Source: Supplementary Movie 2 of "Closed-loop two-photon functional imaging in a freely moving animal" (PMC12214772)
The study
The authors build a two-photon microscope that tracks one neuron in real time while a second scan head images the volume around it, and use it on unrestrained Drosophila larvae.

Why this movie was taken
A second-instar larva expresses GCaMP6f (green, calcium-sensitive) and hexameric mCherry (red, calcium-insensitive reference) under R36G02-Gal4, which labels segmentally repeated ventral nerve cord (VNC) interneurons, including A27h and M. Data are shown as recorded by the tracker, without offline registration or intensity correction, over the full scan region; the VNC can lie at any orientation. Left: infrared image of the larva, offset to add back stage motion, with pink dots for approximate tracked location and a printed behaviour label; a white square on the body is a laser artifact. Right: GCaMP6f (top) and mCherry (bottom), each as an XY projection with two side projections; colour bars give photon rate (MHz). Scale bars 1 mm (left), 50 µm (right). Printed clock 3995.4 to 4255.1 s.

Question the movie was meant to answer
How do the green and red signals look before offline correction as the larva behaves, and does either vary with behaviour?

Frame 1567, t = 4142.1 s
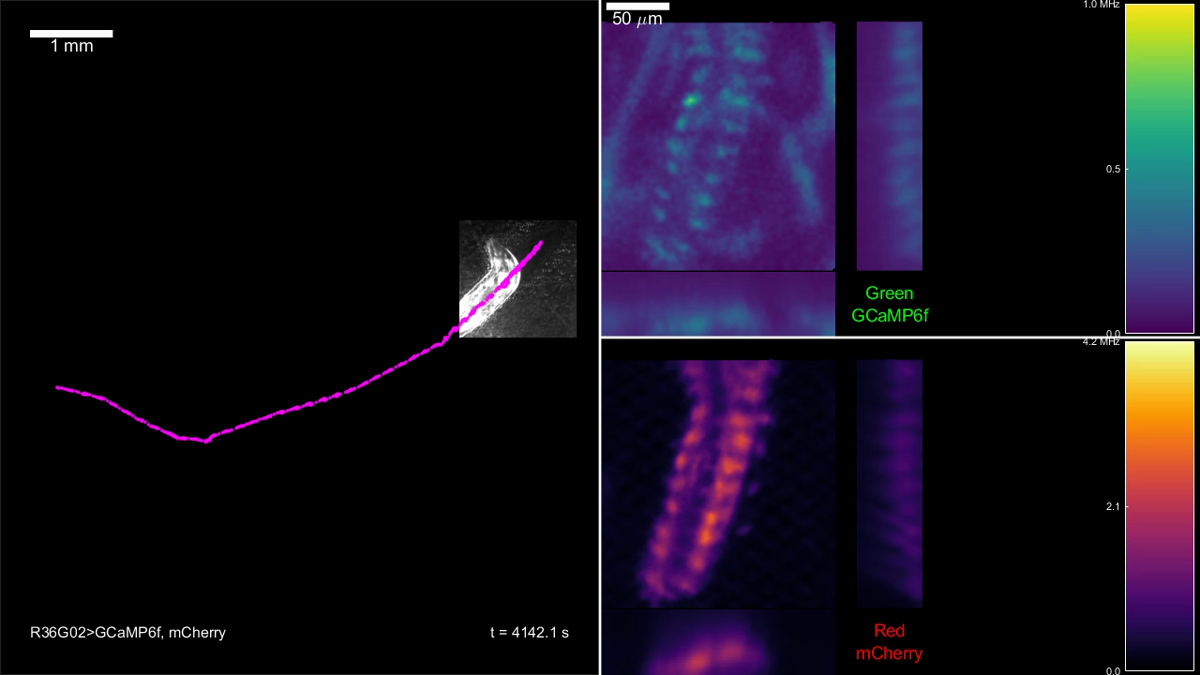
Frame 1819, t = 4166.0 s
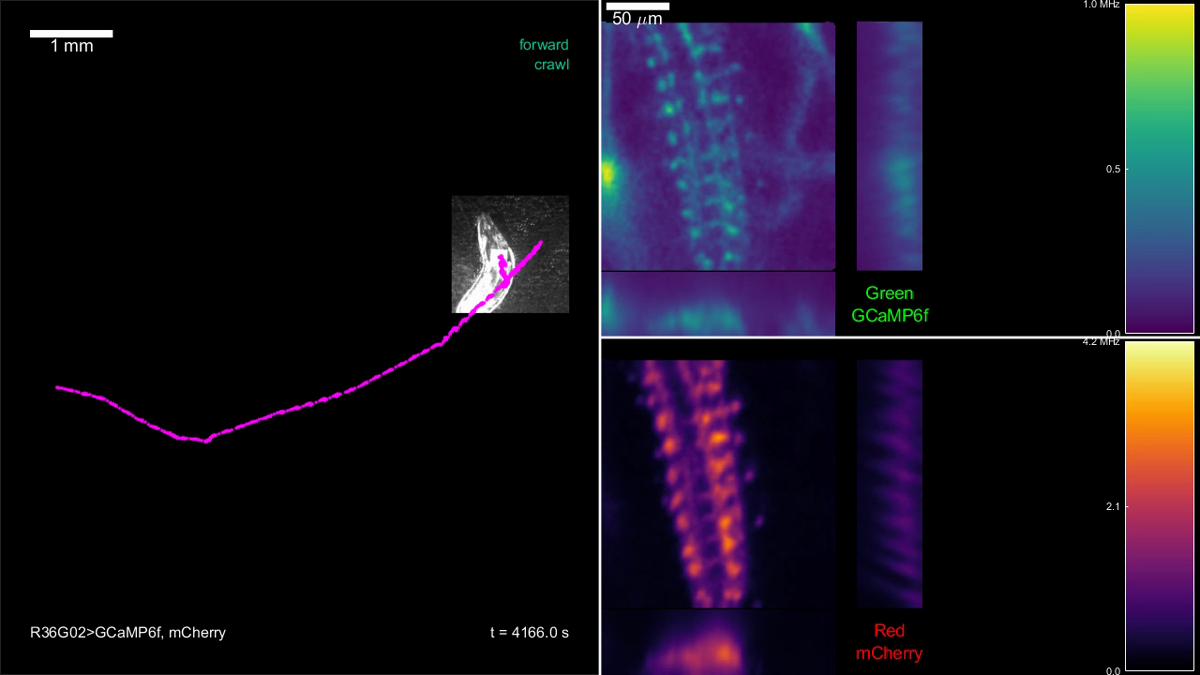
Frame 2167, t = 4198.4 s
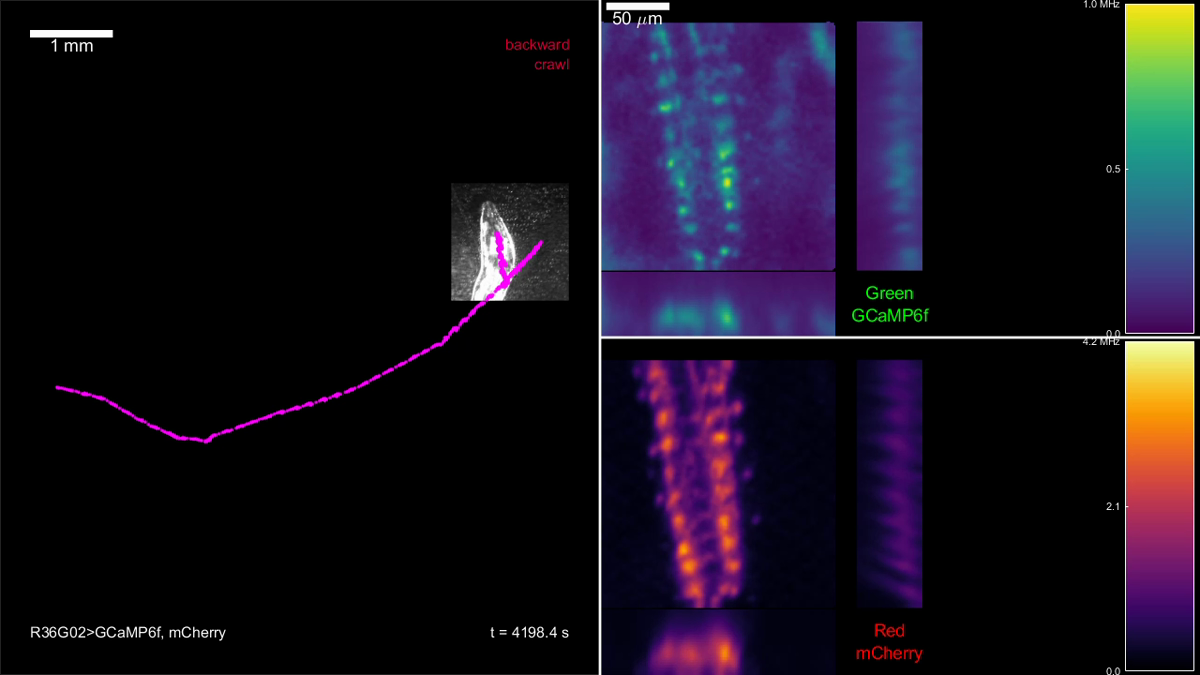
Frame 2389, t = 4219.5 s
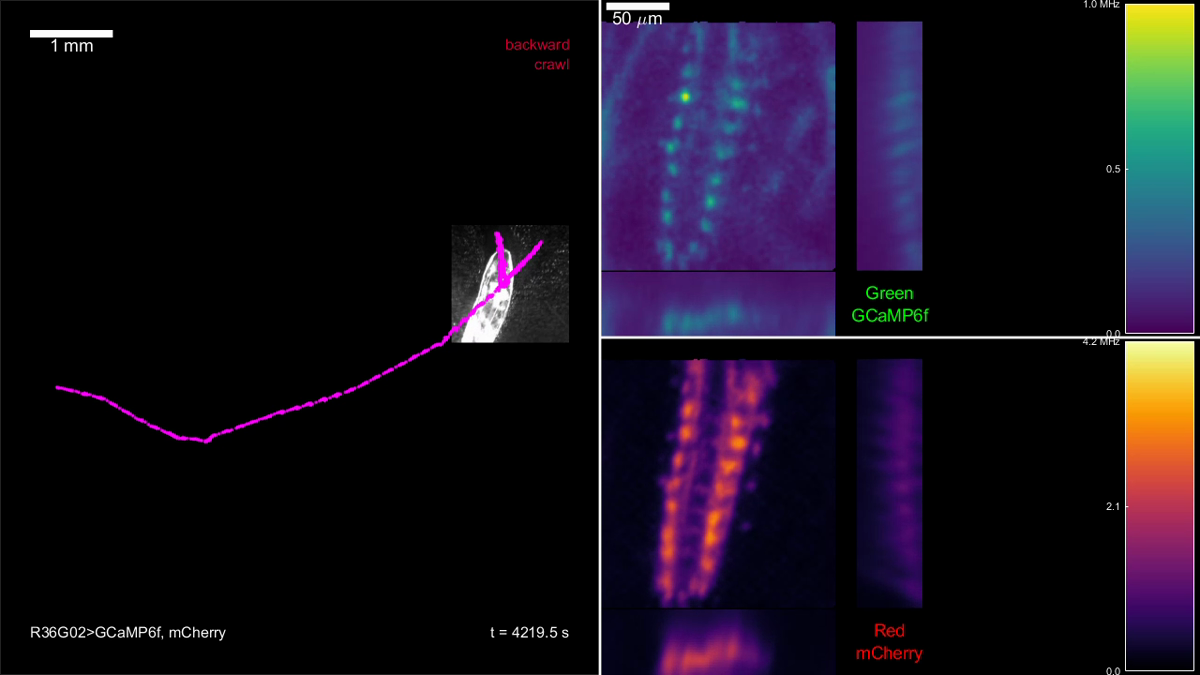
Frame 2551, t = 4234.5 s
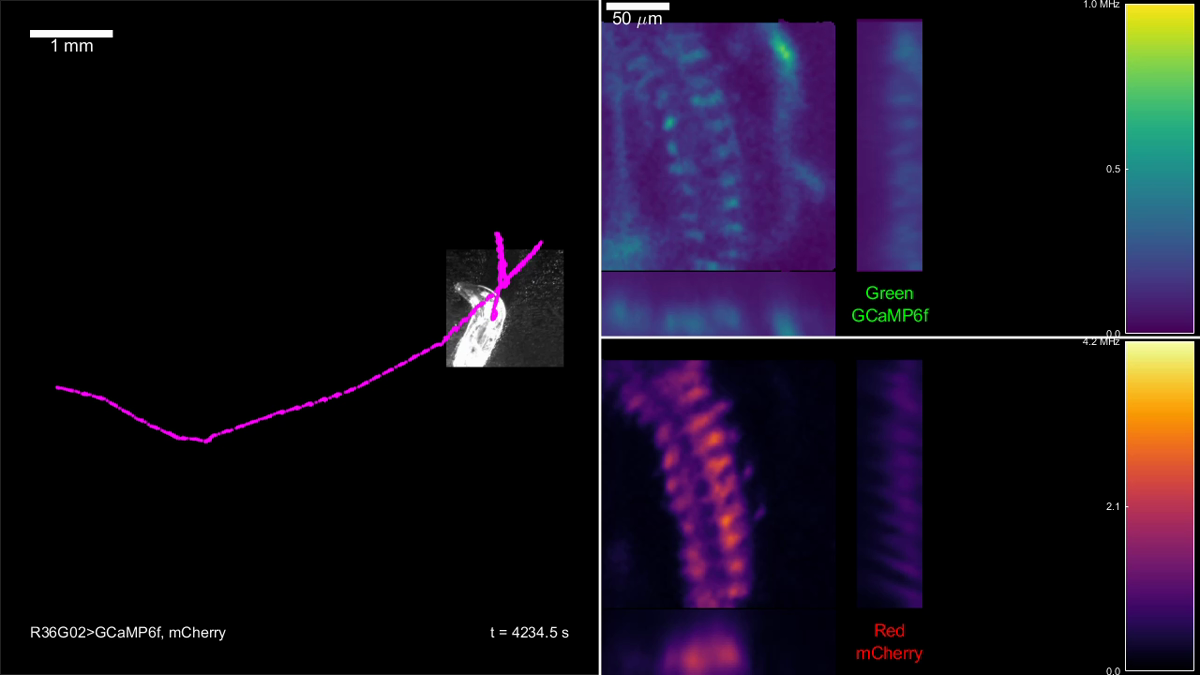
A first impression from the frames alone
A forward wave dies at mid-cord just before a backward wave starts at the front. Seen in the notes: GCaMP6f rises at the tail near 4186 s, fades at mid-cord by 4188 s as backward crawl is first scored (4187.9 s), and an anterior wave starts at 4190.3 s. mCherry does not show this order. Inference: the switch command can stop a wave in flight rather than waiting for the cycle to end, and leaves a silent gap of about 2 s before the opposite wave. Alternatives are a weak wave that failed by itself and so permitted the reversal, or a head bend (4183-4185.6 s) that disturbed the wave mechanically or through sensory feedback. This is one event.

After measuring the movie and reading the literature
A forward wave stops midway before one reversal
In one of the two forward-to-backward changes in a single crawling fly larva, a nerve-cord activity wave that normally runs tail to head stopped halfway, and about one second later a head-to-tail wave began.

Seen once, in one of two reversals in one larva; its cause is untested, because no command neuron is imaged and no second recording was available.

When a fruit fly larva crawls forward, a wave of activity runs along its nerve cord from tail to head; in backward crawling a wave runs the other way. The first reader saw one forward wave stop at mid-cord just before a reversal. The paper's Movie 1 shows the same recording after registration and correction, so the claim could be tested with a ratio kymograph.

The wave is real and it stops. In seven midline A27h process regions, green/red rises in order through the first four (2.5, 3.0, 3.0, 2.5 times baseline, 4186.1-4187.5 s), then falls to 1.4, 1.0 and 1.0. All 48 distinct complete forward waves in the recording are higher than it in the last three regions. In the first four regions it lies within the normal range but near the bottom. mCherry there is flat and in view, and a GFP control larva yields no wave.

Backward crawl is labelled from 4187.9 s, the sampled frame of the arrest. Lateral cells, which the authors attribute to M neurons, start the opposite wave at the front by 4188.9-4189.3 s. The gap is about 1 s, not 2 s, and since the front of the cord is not imaged it may not be a silence at all.

Descending suppression fits: MDN activates Pair1, which inhibits A27h and halts forward crawling. Against it, the other reversal shows no mid-cord arrest, only a tail bump and a pause. Five bumps also failed at the tail, and in four of them the next wave was forward. A head bend came just before the event, and the head retreat at the arrest is too small to rely on. In favour, those failures died at the tail while this wave passed mid-cord. I give the command explanation 0.4.

The event is plotted in the source paper's Fig. 2b,c without comment that I found, and it falls outside the stride averages, which omit the last stride of each bout. Abortive forward waves are described as fairly common in isolated cords, and local inhibition can arrest a wave. What is left as new is a single instance in an unrestrained animal. A decisive test needs many spontaneous reversals with MDN or Pair1 and the whole cord imaged together.

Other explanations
(1) The wave failed by itself and the reversal followed (0.3). For: abortive forward waves are described as fairly common in isolated cords. Five tail-only bumps outside backward bouts did not travel (4110.2, 4148.1, 4161.2, 4182.8 and a weaker one at 4233.8 s); in 4 of 5 the next wave was forward, not backward (4182.8 was followed by the arrested wave itself). Against: all five die at ROI1-2, whereas this wave passed ROI4. No untruncated mid-cord arrest without a reversal was found, but with one arrest in all this is weak.
(2) Bend, sensory feedback or mechanical load stopped it (0.25). For: head bend and pull-back at 4183-4185 s, body still curved. Against: the bend was straightening as the wave ran.
(3) Imaging artefact (0.05). Against: ROI5-7 remain in view with steady red; GFP control gives no wave.
(4) A true silent interval in the whole cord: cannot tell; the anterior-most segments are not imaged.
Not usable either way: a wave at 4254.0 s is low from ROI4 on, but the movie ends at 4255.1 s.

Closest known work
Nearest: PMC12088524 (opened, passages). It says that in fictive locomotion waves fairly commonly abort, calls abortive forward waves posterior bursts, reports frequent direction switches, and models mid-chain arrest. Same: incomplete forward waves and switching. Left as new: one instance in an intact, freely crawling larva, at mid-cord rather than at the tail, just before a reversal.
PMC12214772 (source, opened): plots the event in Fig. 2b,c, no comment found.
PMC6097840 (opened, passages): MDN activates Pair1, which inhibits A27h and blocks forward crawling; same driver (R36G02). Different: optogenetic; the passages read describe no spontaneous wave arrested mid-cord.
PMC4829418 (opened, passages): localized GDL activation halts a forward wave at the lit segments. Different: induced, semi-intact.
PMC11965661 (opened, passages): counts activity that fails to propagate. Different: no reversal timing in the passages read.
PMC3156121 and PMC4918770 (opened, passages): no arrested wave in the passages read.
PMC4637366 and PMC3616270: keyword search only, no match.

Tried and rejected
Photobleaching, focus or field loss in the anterior cord: rejected, red flat and in view. A feeble wave from the start: not supported up to ROI4, but it is on the low side. The two-second silence: shortened to about 1 s. A second example at 4254 s: truncated by the end of the movie. The earlier reversal as a repeat: went against the claim, only a tail bump about 5 s before the backward label. Head retreat as proof of timing: too small to rely on.

